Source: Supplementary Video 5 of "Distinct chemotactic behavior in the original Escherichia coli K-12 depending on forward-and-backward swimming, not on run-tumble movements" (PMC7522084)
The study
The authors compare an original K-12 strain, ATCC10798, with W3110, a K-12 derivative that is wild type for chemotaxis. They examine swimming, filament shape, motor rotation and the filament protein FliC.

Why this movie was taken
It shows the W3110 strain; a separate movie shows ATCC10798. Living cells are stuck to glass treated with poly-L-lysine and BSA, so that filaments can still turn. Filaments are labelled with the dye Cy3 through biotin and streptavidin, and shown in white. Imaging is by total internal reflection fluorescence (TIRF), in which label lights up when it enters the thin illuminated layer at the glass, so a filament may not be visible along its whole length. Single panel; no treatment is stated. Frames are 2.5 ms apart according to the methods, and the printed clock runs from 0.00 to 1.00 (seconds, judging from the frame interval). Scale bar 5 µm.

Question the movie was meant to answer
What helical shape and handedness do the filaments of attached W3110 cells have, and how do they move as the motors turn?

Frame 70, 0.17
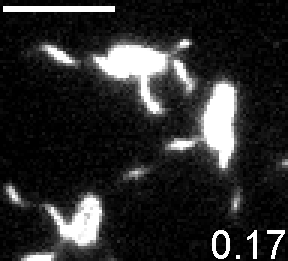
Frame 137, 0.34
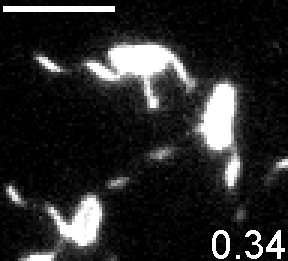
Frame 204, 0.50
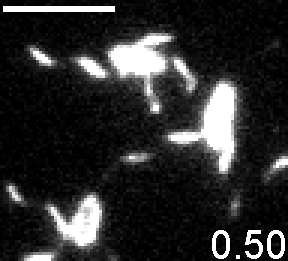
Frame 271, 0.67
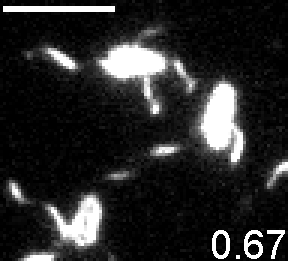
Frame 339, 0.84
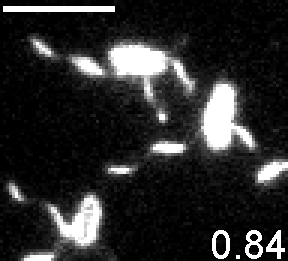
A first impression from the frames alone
Orientation of the lit turns changes with the direction of wave travel. Seen: in sampled frames from outward phases (92, 104, 218, 230, 344, 379) the lit segment slopes down away from the body's midline toward the right-hand cell's side. In frames from inward phases (172, 253, 264, 271, 275) it slopes the opposite way and is often fainter and thinner; frame 204, at the return to outward travel, and frame 310 also show this slope. This disagrees with Note 6, which said the turns seemed to keep the shared tilt. Inference: either the filament changes handedness when driven clockwise, or its axis swings by tens of degrees on the hook at each reversal while the helix stays normal. If the form changed, the same inward travel would no longer imply clockwise rotation, because a right-handed helix driven clockwise sends waves outward.

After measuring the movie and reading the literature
Reversed flagellum swings sideways but keeps its coil
In one short flagellum on a stuck E. coli cell, both motor reversals swung the whole flagellum about 50 degrees sideways over several turns while its left-handed coil apparently stayed the same, so the changed slope of the bright bits is best read as a change of direction, not of shape.

The first reader saw that lit turns of a short filament above the upper cell slope one way when waves travel outward and the other way when they travel inward, and asked whether the filament changes handedness or swings.

Seen: the slope change holds in both inward runs of this one filament. Segment angle is -31 ± 12 deg outward and +21 ± 9 deg inward. It lags: at reversal the strand first backs up along its path with the old slope, then turns over several rotations.

To separate axis from tilt I fitted a rotating helix lit by an evanescent field, with the saturated body masked. The fit chose correctly in 3 of 3 known cases from the paper's shape-change movies. Here left-handed normal beat curly and semi-coiled forms in 3 of 3 inward windows and the one outward window. Against this, with pitch unconstrained the inward margin shrinks to 113 v 137 and 136 v 154, with pitch at its bound, and two inward windows fitted too poorly to enter the axis median. The fitted axis lies near +3 deg outward and +50 deg inward. Relative to it the segments tilt -33 and -29 deg, near the paper's 30.5 deg; this is a consistency check, as the axis assumes a left-handed helix. The body did not move.

So inward travel most likely means CW rotation of a filament still left-handed, and the changed slope is a turn of the axis by about 50 deg. The reader's second option is favoured and the first disfavoured, for this filament.

Untested: the cause. In the ATCC10798 movie one right-handed filament swings clockwise in the image during CCW rotation and anticlockwise during CW in 14 of 16 rotating blocks, the same sense as here, but overall correlation is marginal (p 0.052) and one block opposes. In the present movie the first slow outward run drifts the wrong way (frames 92-116), and two steadily CCW neighbours barely swing. Rolling beside a surface, described for CCW flagella in PMC7326100, fits best, but hook mechanics could contribute or dominate.

I found no report of the swing in the parts of the source paper I read, including the two supplementary figures plotting W3110 filaments. They show transformation within 50 ms of reversal in another cell. Here about 100 ms of CW drive produced none, twice, in one filament. The lower-right filament in the same movie does change its appearance after about frame 235 and was not fitted there, so no wider claim is made.

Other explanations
A. Normal to right-handed form at each reversal (first reader's first option): worse loss in every window, no break in shape at reversal, needs a different base; but the pitch-free margin inward is small. Probability 0.07.
B. Switch of form with no motor reversal: would need an abrupt form change; the continuous backing up of the strand argues against it. 0.02.
C. Artefact: drift or body rotation excluded; no near-identical successive frames; clipping by the saturated body biases raw centroids, hence the masked model. 0.01.
D. Cause of the swing: hook twist, elasticity or locking instead of surface rolling. The locked-hook flips in PMC5703839 occur without rotation about the filament axis, unlike here; but hook bias or torque-dependent stiffness (PMC9133114) could set the plateaus and would explain the steady neighbours. About 0.35 as main cause; not separable with these data. Remaining cause unknown 0.1.

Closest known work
Nearest: PMC7326100 (opened, passages only): E. coli; flagella turning CCW near a surface roll CW about their base, with a mechanism in a figure legend, and a reference to a stuck wild-type swarmer whose flagella roll. Same: in-plane rolling set by rotation. Left as new: one filament swung both ways by its own motor's reversals while keeping left-handed form.
PMC5703839 (opened, passages): Salmonella filaments reorient on CCW-to-CW switches through a transiently locked hook, without turning about their own axis. Here the filament keeps spinning, stays left-handed, and swings back at the opposite switch.
PMC9133114 (opened, passages): E. coli hook bending stiffness rises with twist, in a majority of cases higher under CCW. Possible contributor.
PMC7522084 (source, opened): form change within 50 ms of reversal; ATCC10798 keeps its handedness in both senses.
PMC6048115, PMC8291660: search abstracts only.

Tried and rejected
Raw centroid tracks for axis: biased by the masked body. First helix fits: too few iterations, then a glass-contact penalty that broke right-handed fits so their losses in a check are not evidence; replaced. Tight-pitch right-handed forms: worse. CW-induced stretching of the helix (pitch near 3.0 um when free): not accepted, bound-limited and confounded by axis tilt. One script failed on image format and was split and rerun. Not run: several seeds, fits of the lower-right filament after frame 235, a survey of other reversing W3110 filaments.

